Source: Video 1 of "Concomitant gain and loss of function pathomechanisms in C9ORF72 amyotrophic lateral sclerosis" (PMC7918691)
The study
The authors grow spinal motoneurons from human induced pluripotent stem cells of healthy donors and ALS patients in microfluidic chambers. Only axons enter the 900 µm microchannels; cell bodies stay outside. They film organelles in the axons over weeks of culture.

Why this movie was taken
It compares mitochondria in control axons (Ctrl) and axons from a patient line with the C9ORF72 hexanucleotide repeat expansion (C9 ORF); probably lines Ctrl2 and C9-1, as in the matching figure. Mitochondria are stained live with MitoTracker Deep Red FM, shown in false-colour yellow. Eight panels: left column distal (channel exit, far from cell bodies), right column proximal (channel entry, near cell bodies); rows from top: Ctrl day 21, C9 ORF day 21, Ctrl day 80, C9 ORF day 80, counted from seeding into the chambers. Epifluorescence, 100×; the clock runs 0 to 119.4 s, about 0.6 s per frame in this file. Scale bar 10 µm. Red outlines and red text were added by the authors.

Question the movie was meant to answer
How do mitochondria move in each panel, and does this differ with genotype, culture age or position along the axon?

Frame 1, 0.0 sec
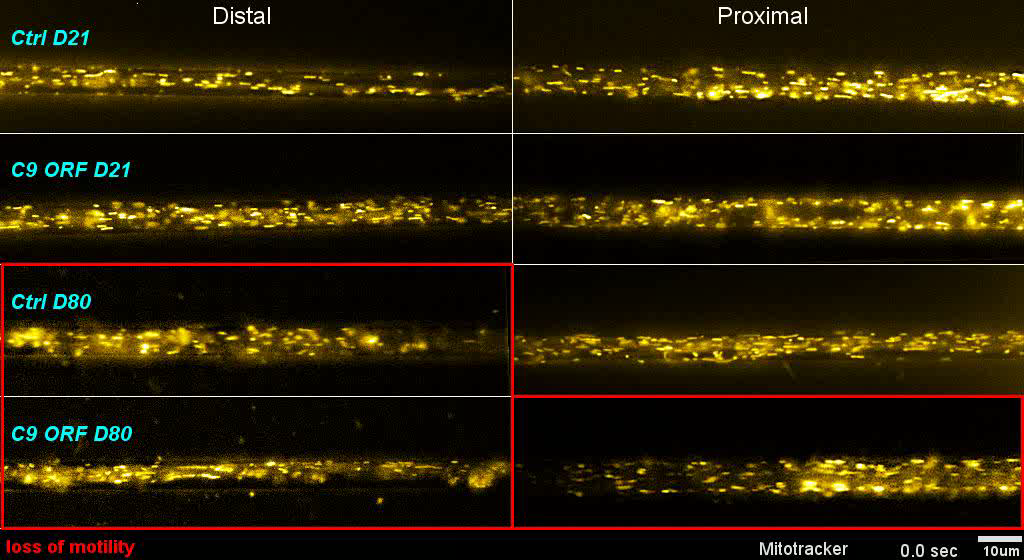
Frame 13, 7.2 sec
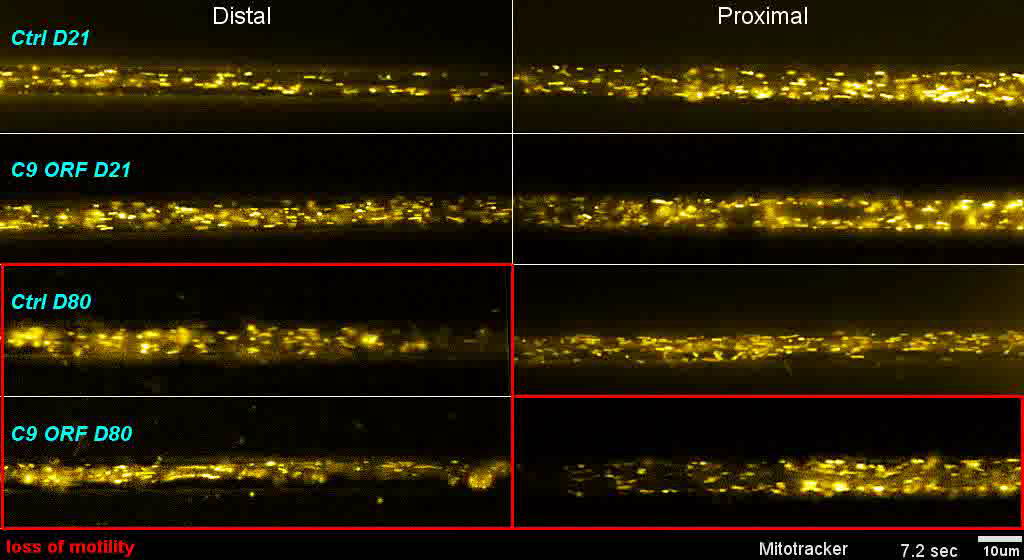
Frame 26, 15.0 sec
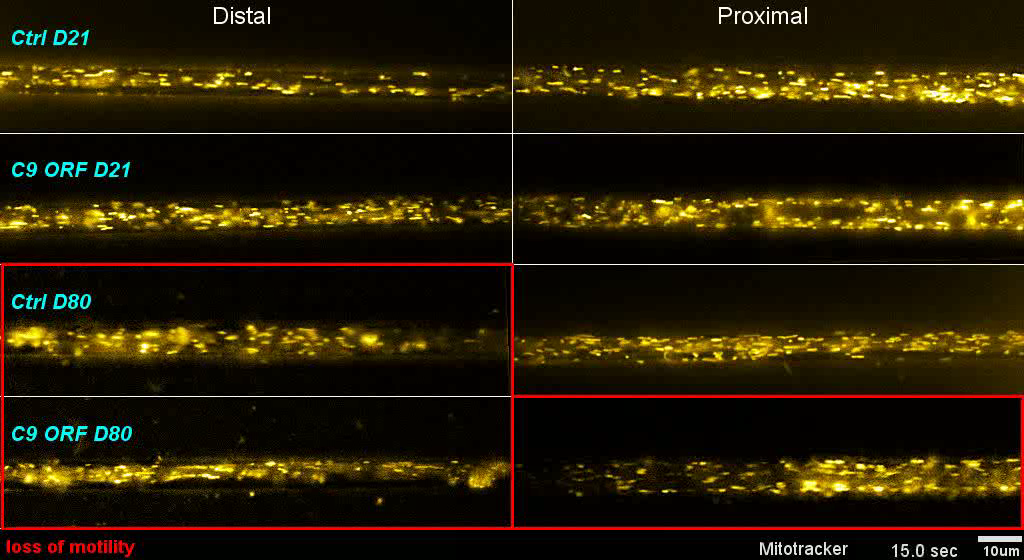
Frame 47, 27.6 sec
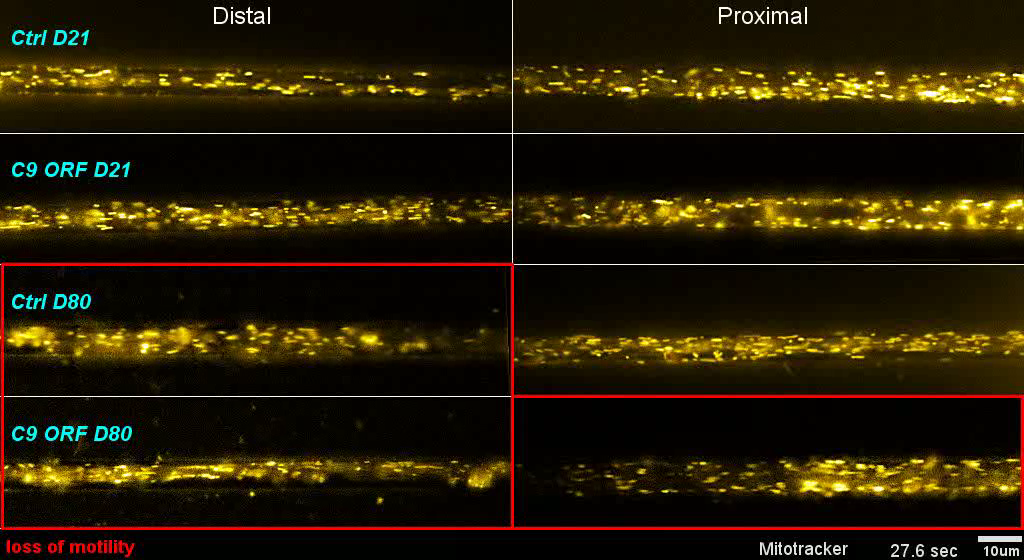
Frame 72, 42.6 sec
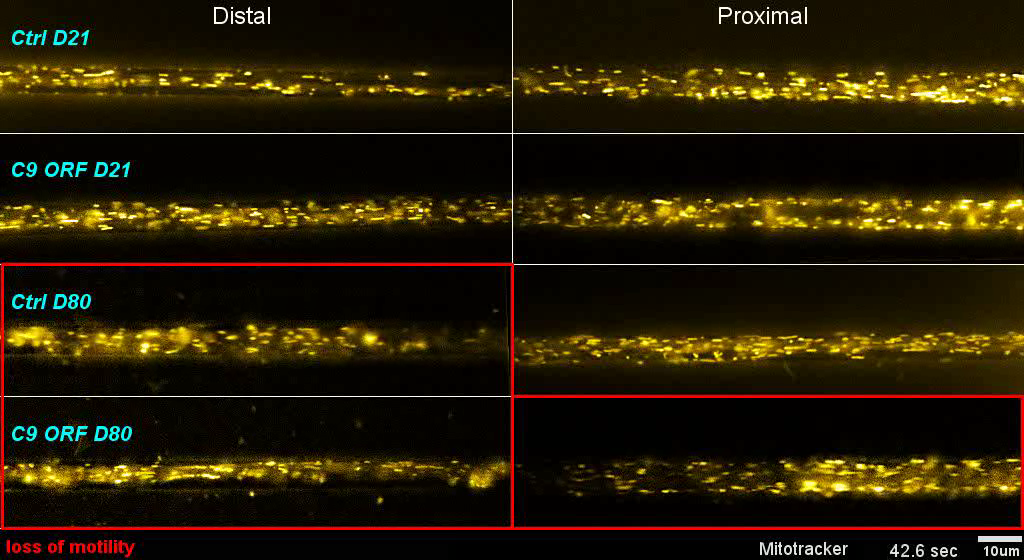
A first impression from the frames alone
Mitochondrial traffic converges in young C9 axons: almost all outward at the channel entry, mostly somaward at the exit. In C9 day 21 proximal axons my count of run segments is 43 outward against 4 somaward, while distal runs are mostly somaward. If the same axons were filmed at both ends, mitochondria would enter the middle of the axon from both sides. That cannot last unless mitochondria accumulate, fuse or are degraded there, or the axon is still being stocked. Control day 21 distal axons are also mostly somaward, so net return from the far end may belong to young axons in general, with the extreme proximal outward bias as the C9-specific part. A general dynein defect fits poorly because distal axons return many. A defect or turnaround that keeps returning mitochondria from reaching the soma would fit. Segments are not independent organelles, and the two panels may show different channels.

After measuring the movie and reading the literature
One-way mitochondria in one C9 field only
In the one young C9 channel-entry field shown, moving mitochondria do run almost all one way, but a control entry field leans the same way and the authors' line-level direction ratios show no C9 difference, so the proposed converging traffic in C9 axons is not supported.

The proposal was that young C9 axons send mitochondria outward at the entry while the exit sends them back, so traffic converges. What it most needs cannot be run here: both ends and the middle of one channel, further C9 fields, and raw-file orientation. The one available line-level test, the authors' own direction ratio, shows no C9 difference at day 21.

The movement itself is real. In the single C9 day 21 proximal field, 28 of 33 runs are outward; in the single distal field, 20 of 29 are somaward. The proximal bias held in 12 of 12 tracker settings, both halves and a mirror test, and kymographs show it.

The C9-specific reading does not follow. Control distal axons also return most mitochondria (22 of 31), so only one field carries the C9 claim. Control entry fields themselves disagree: 18:18 at day 21 and 17:4 at day 80, although the latter depends on tracker settings and falls to 7:7 at some. Against control day 21 alone the C9 entry does differ (p = 0.0025), but runs share axons and there is one field per condition.

The facing of the panel is a further doubt. In the other four motile panels, outward movers tend to be longer; in C9 proximal the leftward ones are shorter, resembling somaward movers elsewhere. One LysoTracker panel, control day 21 distal, also runs opposite to its four motile companions (33 left, 2 right). But my recheck weakened this: the inversion rests on five rightward tracks, apparently three organelles, its lane-bootstrap intervals include no effect, and leaving out one track moves p between 0.006 and 0.145. Background glow and the authors' standardised readout speak against a reversal. Lysosomes in another C9 entry field return normally, which does not test mitochondria.

I judge about 50% ordinary imbalance of one channel, 30% reversed or mislabelled panel, 14% real position-dependent traffic in young axons of any genotype, and 4% a C9-specific effect. "Artefact" here means that a single field, by sampling or by facing, looks like a genotype effect; the motion is genuine.

The closest paper already describes converging mitochondrial fates in normal mouse axons (PMC4865487). What remains new is one unreplicated contrast between two fields. The cheap decisive step is to check raw orientation and plot per-channel ratios for all day 21 movies.

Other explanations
1. Position-dependent traffic in young axons generally: supply at the entry, return at the exit (about 14%). For: distal return is alike in Ctrl (22 of 31) and C9 (20 of 29); converging fates are published for normal axons. Against: Ctrl D21 proximal is 18:18.
2. C9-specific block or turnaround of returning mitochondria (about 4%). For: 28:5 against 18:18, p = 0.0025. Against: the flat line-level ratios and Ctrl D80 proximal 17:4. C9 D21 proximal lysosomes return in another field, but this does not test a mitochondrion-specific block.
3. Shortened outward mitochondria in C9 instead of a reversal, compatible with (a) or rival 2. Against: C9 D21 distal outward movers are longer, 1.36 vs 0.91 µm, p = 0.009 (n = 9), and elongation at D21 is flat. Not excluded.
4. Tracking or compression artefact (under 1%). Against: synthetic, mirror and parameter tests, kymographs.
5. General dynein failure (under 1%). Against: 20 somaward mitochondrial runs in C9 distal and retrograde acidic organelles.

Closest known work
Nearest: PMC4865487 (opened). Whole-axon photoconversion in normal mouse hippocampal neurons: mitochondria leaving the axon end stopped and fused mid-axon and never reached the soma, and most leaving the soma did not reach the end. Same: converging fates. Differs: no C9, mouse, organelles followed individually. Left as new: only an unreplicated 28:5 versus 9:20 contrast between one C9 entry and one C9 exit field.
PMC6233479 (opened): same laboratory's pipeline; rightward = retrograde, leftward = anterograde, ratio per movie. FUS/TDP43, not C9; no statement on panel reversal in the passages read.
PMC11252479 (opened): C9 neurons at 21 days after final seeding, mitochondria about 15% slower in both directions; no entry-exit contrast in the passages read.
PMC8034861 (opened): both directions impaired in C9 motor neurons at day 38.
PMC7847443 (searched inside): C9 bioenergetic and axonal deficit; only a general passage on direction.
PMC7896009 (opened): retrograde transport renews zebrafish axon-terminal mitochondria within a day.
PMC9983700 (opened): anterograde fraction falls with maturation in rat retinal axons.

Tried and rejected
LysoTracker panels as an in-field polarity marker: fields do not match; an apparent match of 0.47-0.55 in a check came from the panel label text. Background glow as proof of facing: it rises toward the outer side in the mitochondrial D21 panels and in the odd LysoTracker Ctrl D21 distal panel alike. Speed as polarity marker: C9 speeds are about 0.5-0.6 µm/s both ways. Whole-panel spectral direction is a weak measure (synthetic 0.56 for 70% left) but ranks C9 D21 proximal highest, 0.63. Length as firm proof of reversal: rechecked with lane bootstrap and leave-one-out, too fragile, so I lowered the reversal from about 42% to about 30%.

